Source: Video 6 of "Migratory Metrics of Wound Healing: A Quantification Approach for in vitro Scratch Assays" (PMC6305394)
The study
The authors grow cell lines as a layer in 24-well plates, scrape a straight line through it with a 200 µl pipette tip, and film the scratch live. They then track cells to measure displacement, velocity and number of nearest neighbours, as a way of describing how cells migrate, singly or collectively.

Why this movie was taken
It is one of a set filming three human high-grade serous ovarian adenocarcinoma lines (A4, OVCA420, OVCAR3) without and with serum. This one is OVCAR3 with serum, as its label says. No fluorescent marker is mentioned; the image is greyscale. The proliferation inhibitor mitomycin C is listed for the serum-free movies but not in this movie's caption, so whether it was present is unsure. Single panel with black side borders; the scratch runs horizontally, with cells above and below. The protocol gives a 10X objective and one image every 30 min; the printed clock runs from 0 to about 16 h. Scale bar 500 µm.

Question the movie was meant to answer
How do OVCAR3 cells at and behind the scratch edges behave over time in serum, and does the gap change?

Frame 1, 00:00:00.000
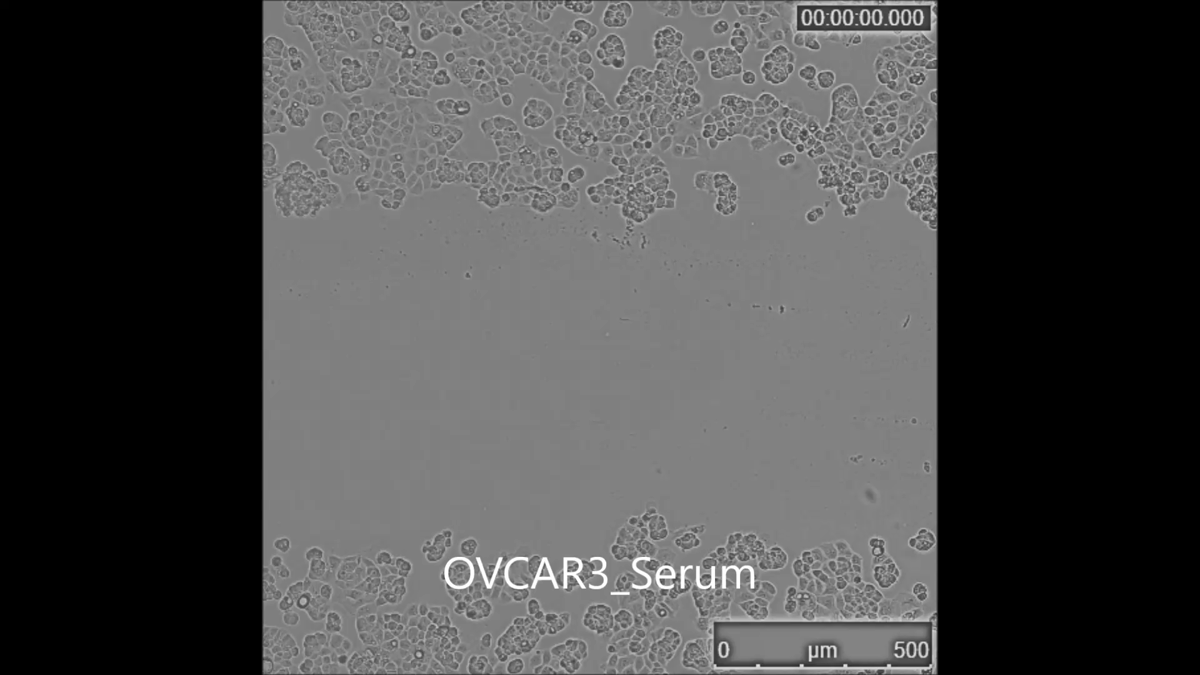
OVCAR3 cells are epithelial ovarian cancer cells that hold together through cell-cell junctions, and in other work they are known to keep E-cadherin and grow as cohesive islands. Scratching frees one side of the edge cells from contact. In many epithelia, such cells then extend Rac- and Arp2/3-driven lamellipodia, grip the substrate through integrins and pull their followers along by their junctions. Serum supplies growth factors, adhesion proteins and lipids such as LPA that can promote spreading, motility and division. The movie tests whether these cells advance, singly or as sheets, and whether the gap narrows. Division could also add cells, since it is unsure whether mitomycin C was present.

At time zero the gap is about 700–800 µm wide and holds only scattered debris, probably scraped remnants. The layer was not fully confluent: flat, polygonal cells fit together in islands, with bare substrate between them and compact, bright-rimmed clumps among or on top of them. Rounded, heaped cells sit along much of both edges, probably partly detached or contracted by the tip, although similar clumps far behind suggest that piling up is also this line's habit. No broad lamellipodia are obvious yet, so the edge cells do not appear to have begun invading.

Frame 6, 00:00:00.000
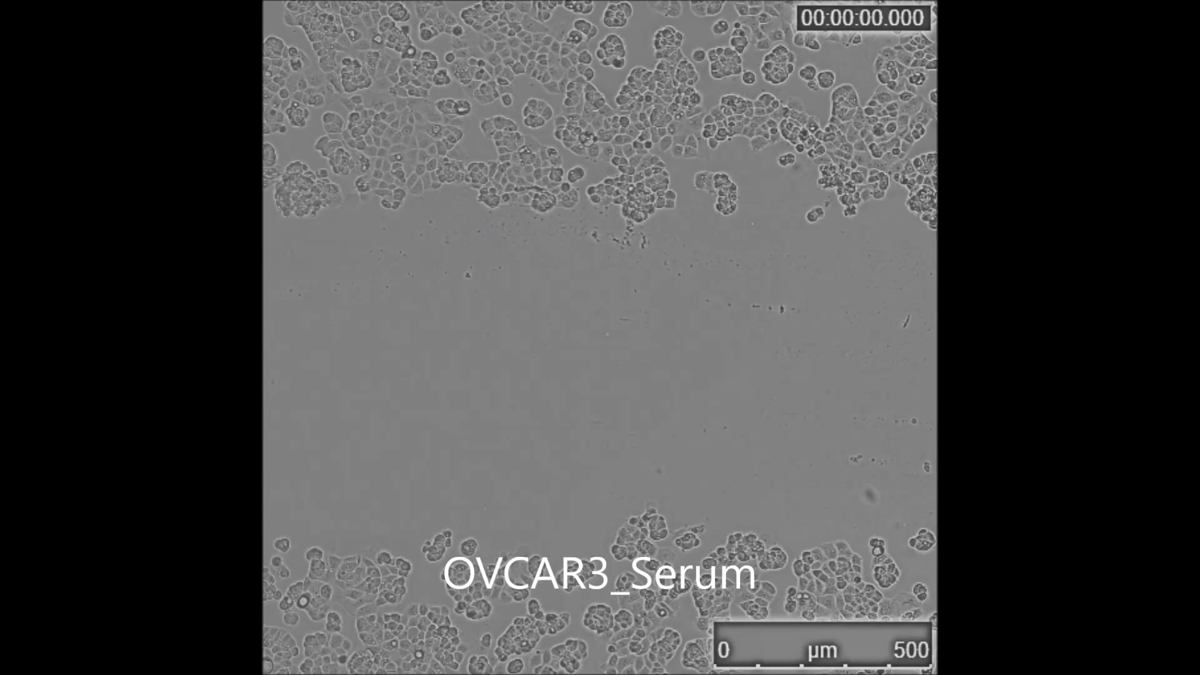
The OVCAR3 cells have had no time to respond: the clock still reads zero, and the cells, clumps and gap debris are unchanged. This is the same time point repeated, so the stillness says nothing about how motile the cells are and simply fixes the baseline.

One detail adds to that baseline. The edge cells start from two different states. In places a flat sheet of tightly fitted polygonal cells reaches the gap, and next to the large heaped clump a faint, thin margin may be a cell that was already spread there. Elsewhere rounded, piled cells form the front. The flat cells, already spread on the substrate, are probably better placed to push out lamellipodia, whereas the heaped cells would first have to strengthen their grip and flatten. Any early advance may therefore be uneven along the edge.

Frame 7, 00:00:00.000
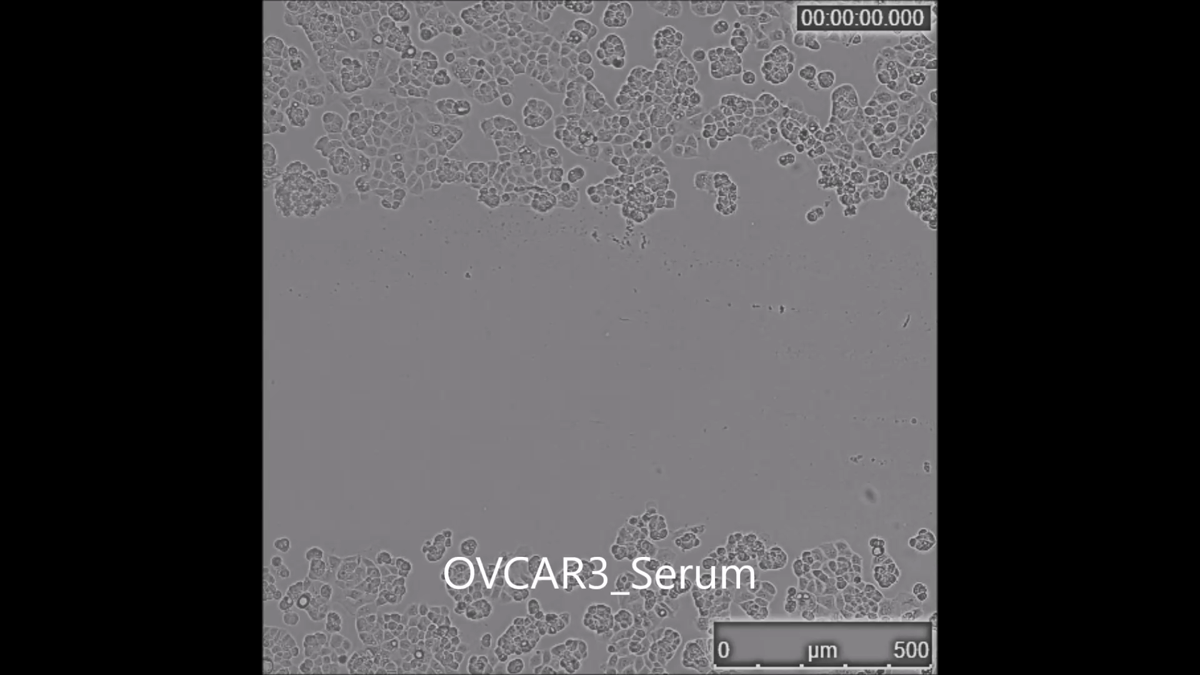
The OVCAR3 cells are still at the moment of scratching: the clock again reads zero, and the edge cells, the heaped clumps and even the finest debris in the gap keep the same places. No biological time has passed, so the lack of movement does not show that the cells are slow to respond, and the baseline stands.

The open substrate holds only debris, mostly specks much smaller than a cell with a few larger scraps near a cell's length, and no attached cells are visible in the middle of the gap. Cells that later appear there will therefore most likely have come from the two edges, or from floating cells or clumps that settle, rather than from survivors growing in place.

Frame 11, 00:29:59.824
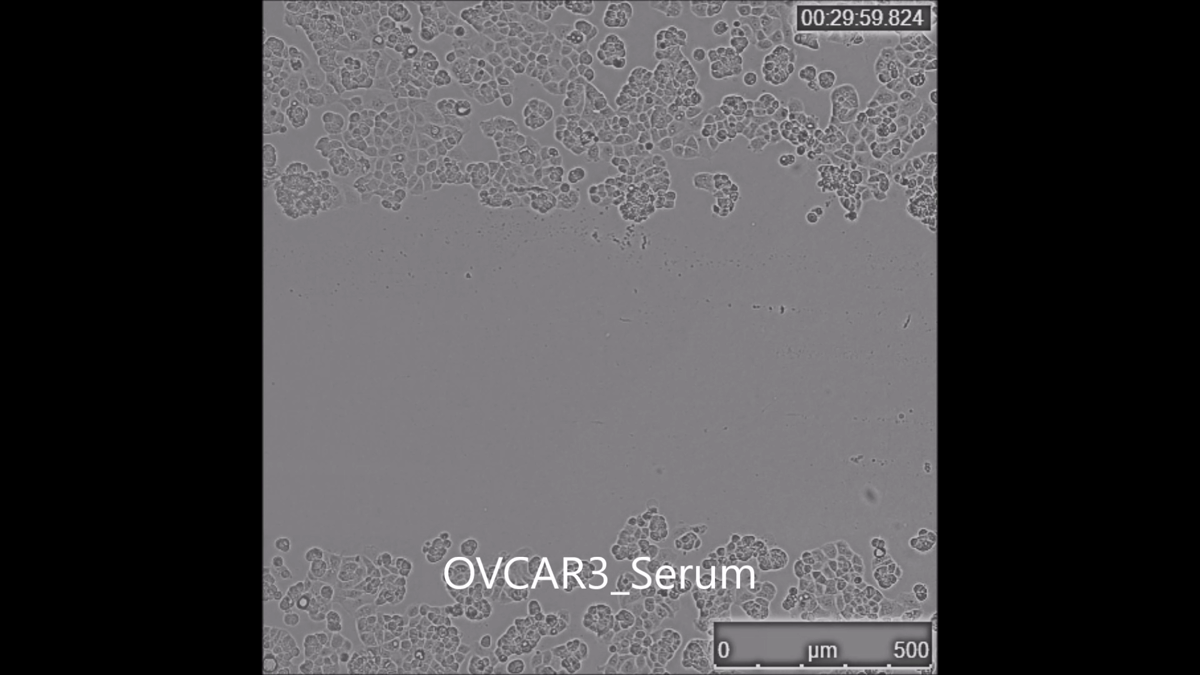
The OVCAR3 cells are now rearranging within their clumps, but they have not begun to advance as a front. In the first real half hour, both edges keep their outlines and the gap stays about as wide. Debris stuck near the upper edge has hardly moved, so the local changes in the cells are not stage drift.

The clearest changes are at the upper edge. The small isolated island changes shape as its heaped cells shift against its flatter lobe, the ragged edge clump reshuffles its rounded cells toward a narrower tip, and the loose pair in front of it turns and changes outline. These moves of a cell width or less probably reflect actomyosin contraction and remodelling of junctions and weak adhesions, although loosely held cells could also be shifted by the medium. The flat polygonal sheets barely change. One very thin, faint margin is now visible where the upper sheet curves back from the gap, but the coarser first images cannot show whether it is new, so my guess that flat cells would lead is still untested.

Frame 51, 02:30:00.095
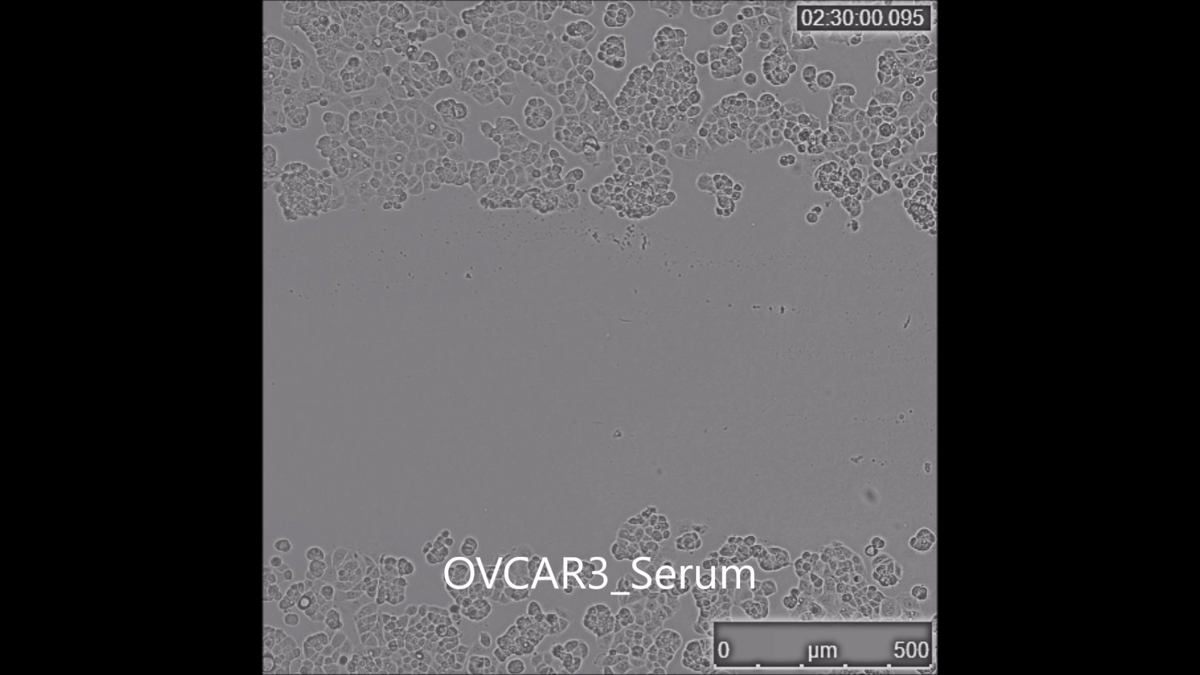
The OVCAR3 cells are probing, pulling back and dividing rather than invading: after two more hours both edges hold nearly the same line. Behind the ragged clump a cell rounds up at 1.5 h, has become two small, dark bodies at 2 h, and both are flattening by 2.5 h. This is the sequence of mitotic rounding, cytokinesis and re-adhesion, so any mitomycin C did not block every cell.

Flat cells in the upper layer briefly pushed thin, faint margins into open space, and a pointed protrusion beside the ragged clump came and went. This partly supports flat cells being readier to protrude, but without stable integrin adhesions or sustained polarity, such protrusions would not carry the body forward.

Contraction and cohesion seem to dominate elsewhere. The ragged clump and the large heap become more compact, the small island's flat lobe shrinks, and a broad lobe behind the edge draws in, as cadherin-linked actomyosin tension or weak attachment would allow. One cell at the ragged clump's tip separates and becomes smaller and darker, so it may be dying rather than migrating. A small body newly present in mid-gap, far from both edges, has probably settled from the medium.

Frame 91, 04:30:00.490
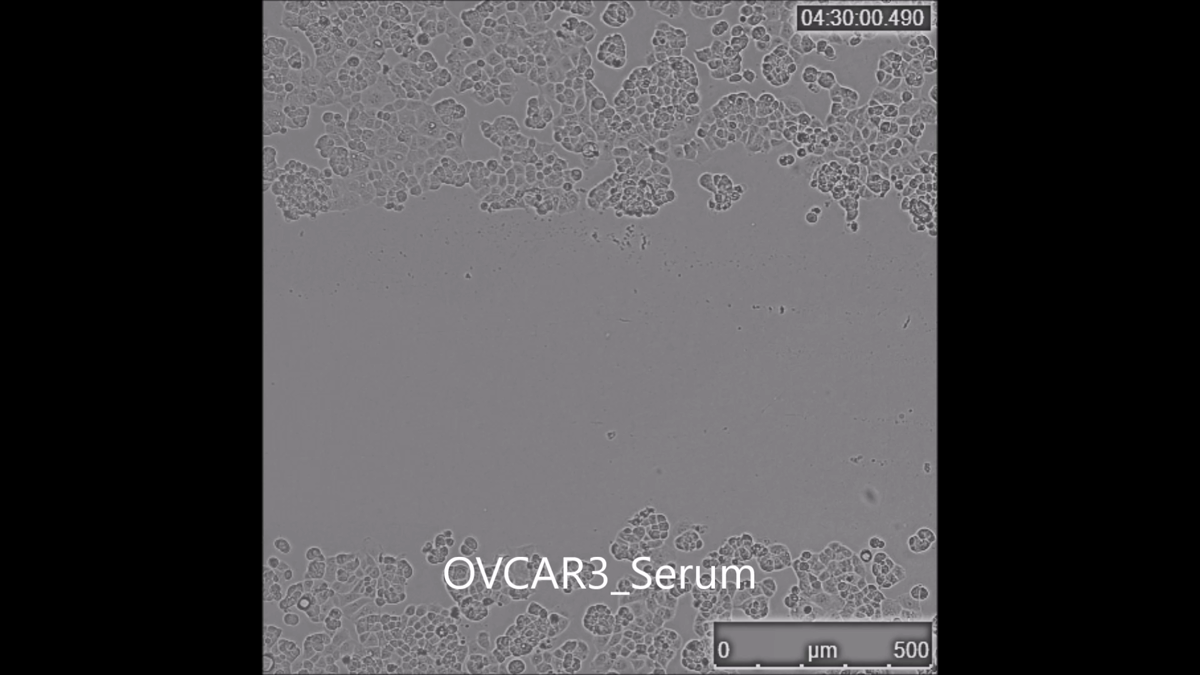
The OVCAR3 cells are still reinforcing their cohesion rather than closing the wound: four and a half hours in, both edges hold nearly the same line. In an open pocket behind the upper edge, a lone round cell divides by 3 h. Its two daughters stay in contact as they taper and grip the substrate, so new cells are being added inside the layer, where they can spread into free space.

On the small upper island, the former flat lobe has drawn up into a rounded, bright-rimmed bulge. Behind that edge, a rounded pair and a neighbouring lobe now appear to touch. Junctional adhesion and actomyosin tension probably favour such compaction over spreading, though weak substrate grip would look similar.

The flat cells remain the more exploratory ones. Where the upper sheet curves back from the gap, they keep faint, thin margins on the open substrate, but their bodies do not follow. Serum may therefore permit protrusion without yet giving sustained traction.

The ragged clump's small, dark tip cell stays put, which fits a dying cell better than a leader. The mid-gap body shifted about 20 µm, nearly all between 3 and 3.5 h, then stopped, suggesting loose attachment rather than steady crawling.

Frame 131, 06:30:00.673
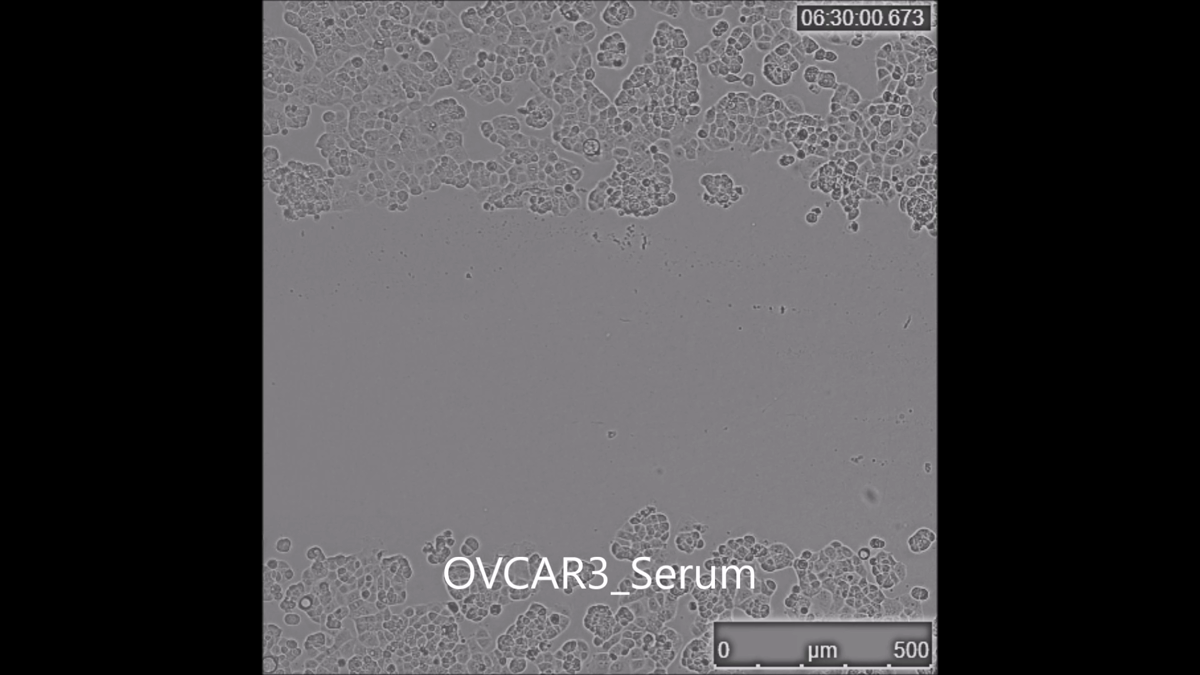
The OVCAR3 cells are dividing and rearranging within the layer, while neither edge has clearly advanced. Near the far end of the upper layer, one cell shows two dark poles at 5 h and has spread as daughters half an hour later. A second, rounded by 5.5 h with a dark line across its middle, becomes two dark daughters side by side at 6.5 h. That line fits a metaphase plate seen edge-on, so these are divisions. A neighbour shows the same line at 6 and 6.5 h but has not yet split.

The small upper island draws its bulge and indented side into a more compact mass without travelling, which fits cadherin-linked actomyosin tension outweighing grip on the substrate. Behind that edge, the lobe that seemed to join the rounded pair stretched into a narrow neck, then shortened. Where the upper sheet curves back, flat cells keep thin margins, but their bodies do not follow. Open pockets inside the layer nevertheless shrink slowly, so spreading goes on behind the front.

Elsewhere in the upper layer, one cell is conspicuously large, round and bright-rimmed, with a small, condensed dark body at its margin. That better fits a swelling, dying cell than mitosis. The dark tip cell and mid-gap body stay put.

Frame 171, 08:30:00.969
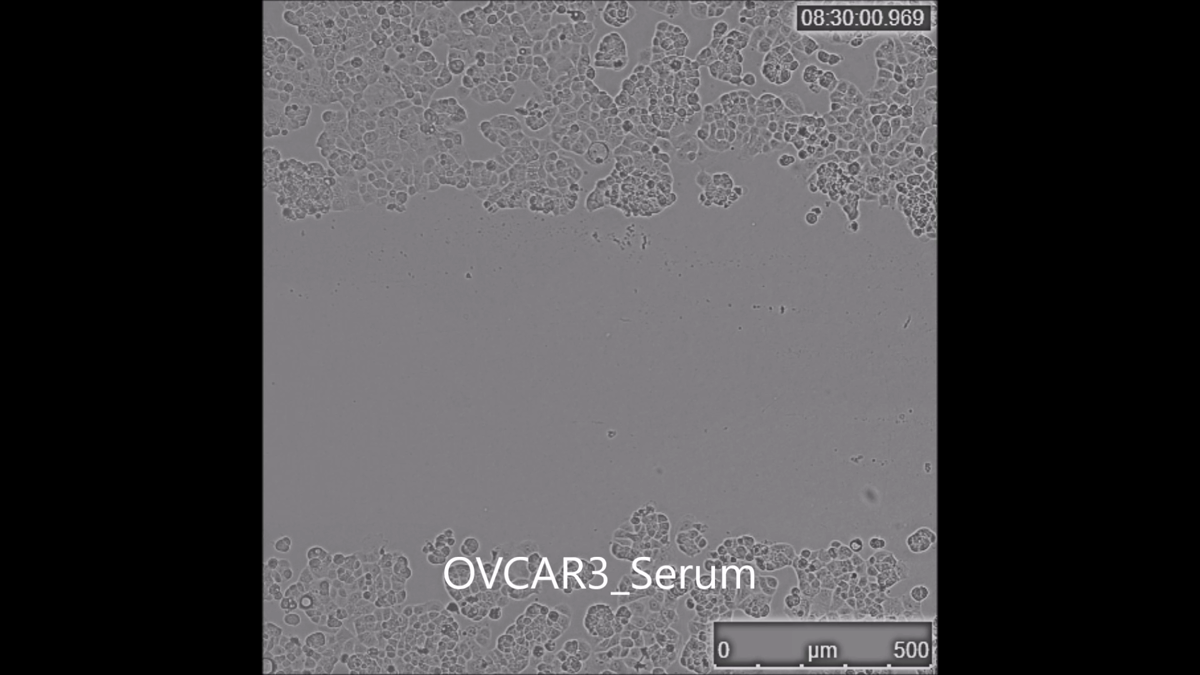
The OVCAR3 cells are still remodelling locally, and some now spread outward again, but neither edge advances and the gap keeps about the same width. On the small upper island, a thin, faint lobe re-emerges beside the compact mass by about eight hours and persists half an hour later. Its compaction is therefore reversible, probably through a shifting balance between actomyosin tension and Rac-driven spreading. Between the large heap and the curved sheet, a cell also appears to flatten, yet the cells around it do not follow.

At the far end of the upper layer, the daughters of the last division have flattened by 7 h. The neighbour with the dark central line keeps it until 7.5 h, then is a single round cell with no visible daughters. Its mitosis seems delayed and may have failed, though a division out of the image plane could look similar.

Cohesion still shapes the heaps: the ragged clump gathers into a tapered point, while its dark tip cell stays put. Behind the edge, an isolated island smooths its lumpy outline, as tightening junctions could produce.

The conspicuous round cell enlarges from about 40 to nearly 50 µm into a clear-centred ring, with a dark body at its rim. This fits a dying cell whose membrane balloons with fluid better than mitosis.

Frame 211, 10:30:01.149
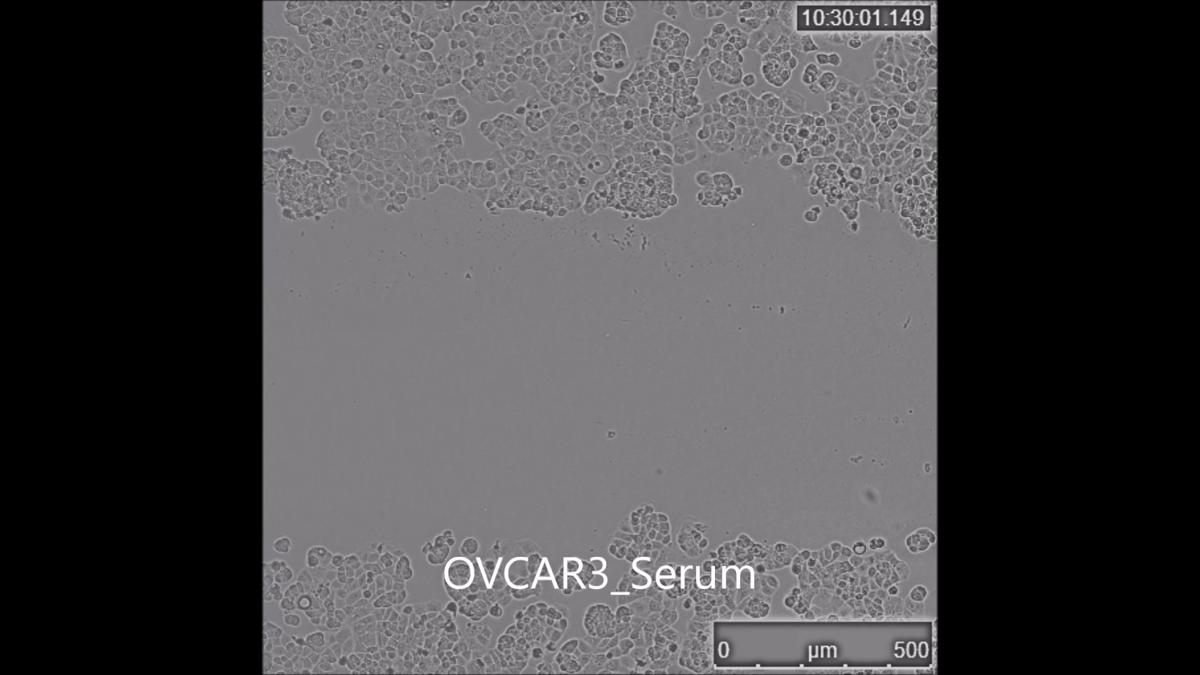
Some OVCAR3 cells are now spreading into nearby free space while staying joined to their neighbours, but this remains local and the wound is about as wide as before. In the notch between the large heap and the curved sheet, the flattened cell noted earlier now belongs to a smooth-bordered patch of several flat cells. On the heap's other side, its flank meets the neighbouring sheet and closes the narrow channel that opened onto the wound. Rac-driven spreading, restrained by cadherin junctions, could fill such pockets without single cells escaping. Flat cells between the ragged clump and the neighbouring heap also hold thin, pointed margins toward the gap, with little body movement.

The loose round cell in front of the ragged clump divides at about 9.5 h: two dark daughters appear, then stay together as a rounded doublet. Even an almost free cell at the front therefore divides without crawling away.

The small island's new lobe widens until about 9.5 h, then draws up rounder and more distinct, while the island does not travel.

In the upper layer, the ring fades to a faint outline with two small, dark bodies beside and inside it. Condensed remnants in a collapsing membrane fit a dying cell best. The dark tip cell stays put.

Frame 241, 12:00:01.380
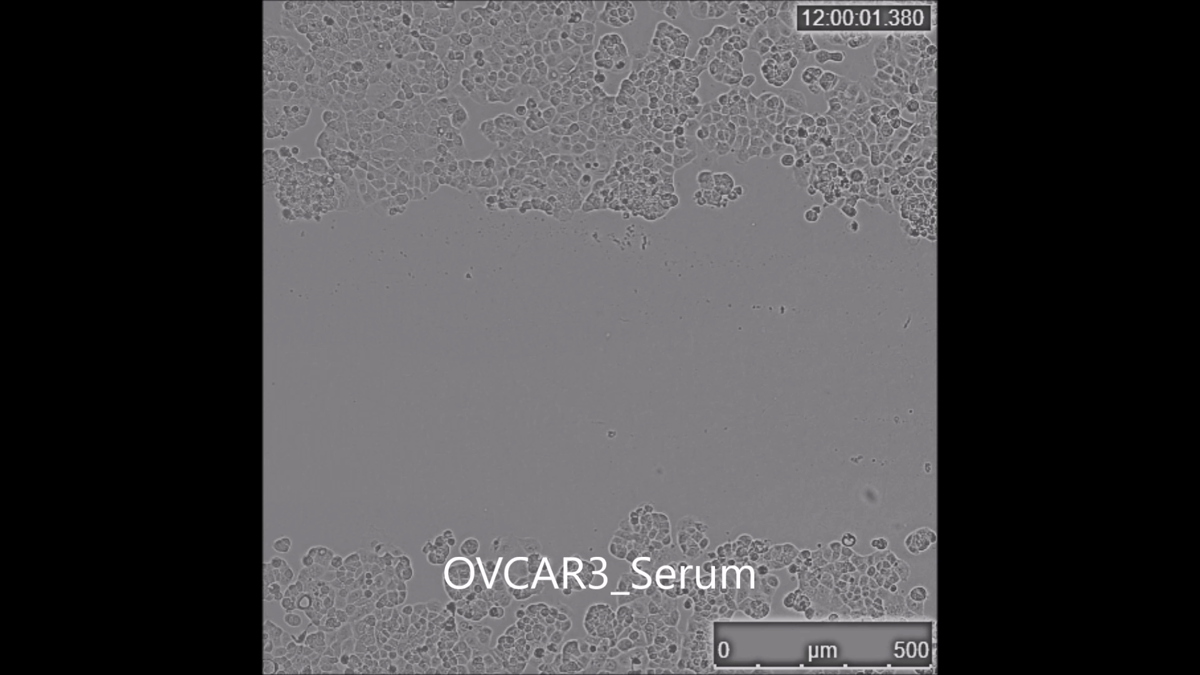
Flat OVCAR3 cells keep widening their hold on the substrate around the heaps, but this is still local spreading; both edges hold nearly the same line and the gap does not visibly narrow. At the large heap's side away from the small island, a rounded flank becomes a thinner, tapered margin joined to the neighbouring sheet. Flat cells beside the ragged clump keep faint margins on open substrate, and its tip broadens sideways. Rac-driven spreading at the base of heaps, held back by junctions, would give this pattern.

The small island stays in place, its side lobe looking somewhat flatter. At the lower edge, one round, bright-rimmed cell gradually shifts about 30 µm and sits slightly further toward the gap. With no obvious lamellipodium it may be loosely attached, perhaps pushed by neighbours, rather than crawling.

The ring-like cell's outline is no longer distinct, and only two small, dark bodies remain where it was. They never flatten as daughters would, so death with a collapsed membrane is the best reading.

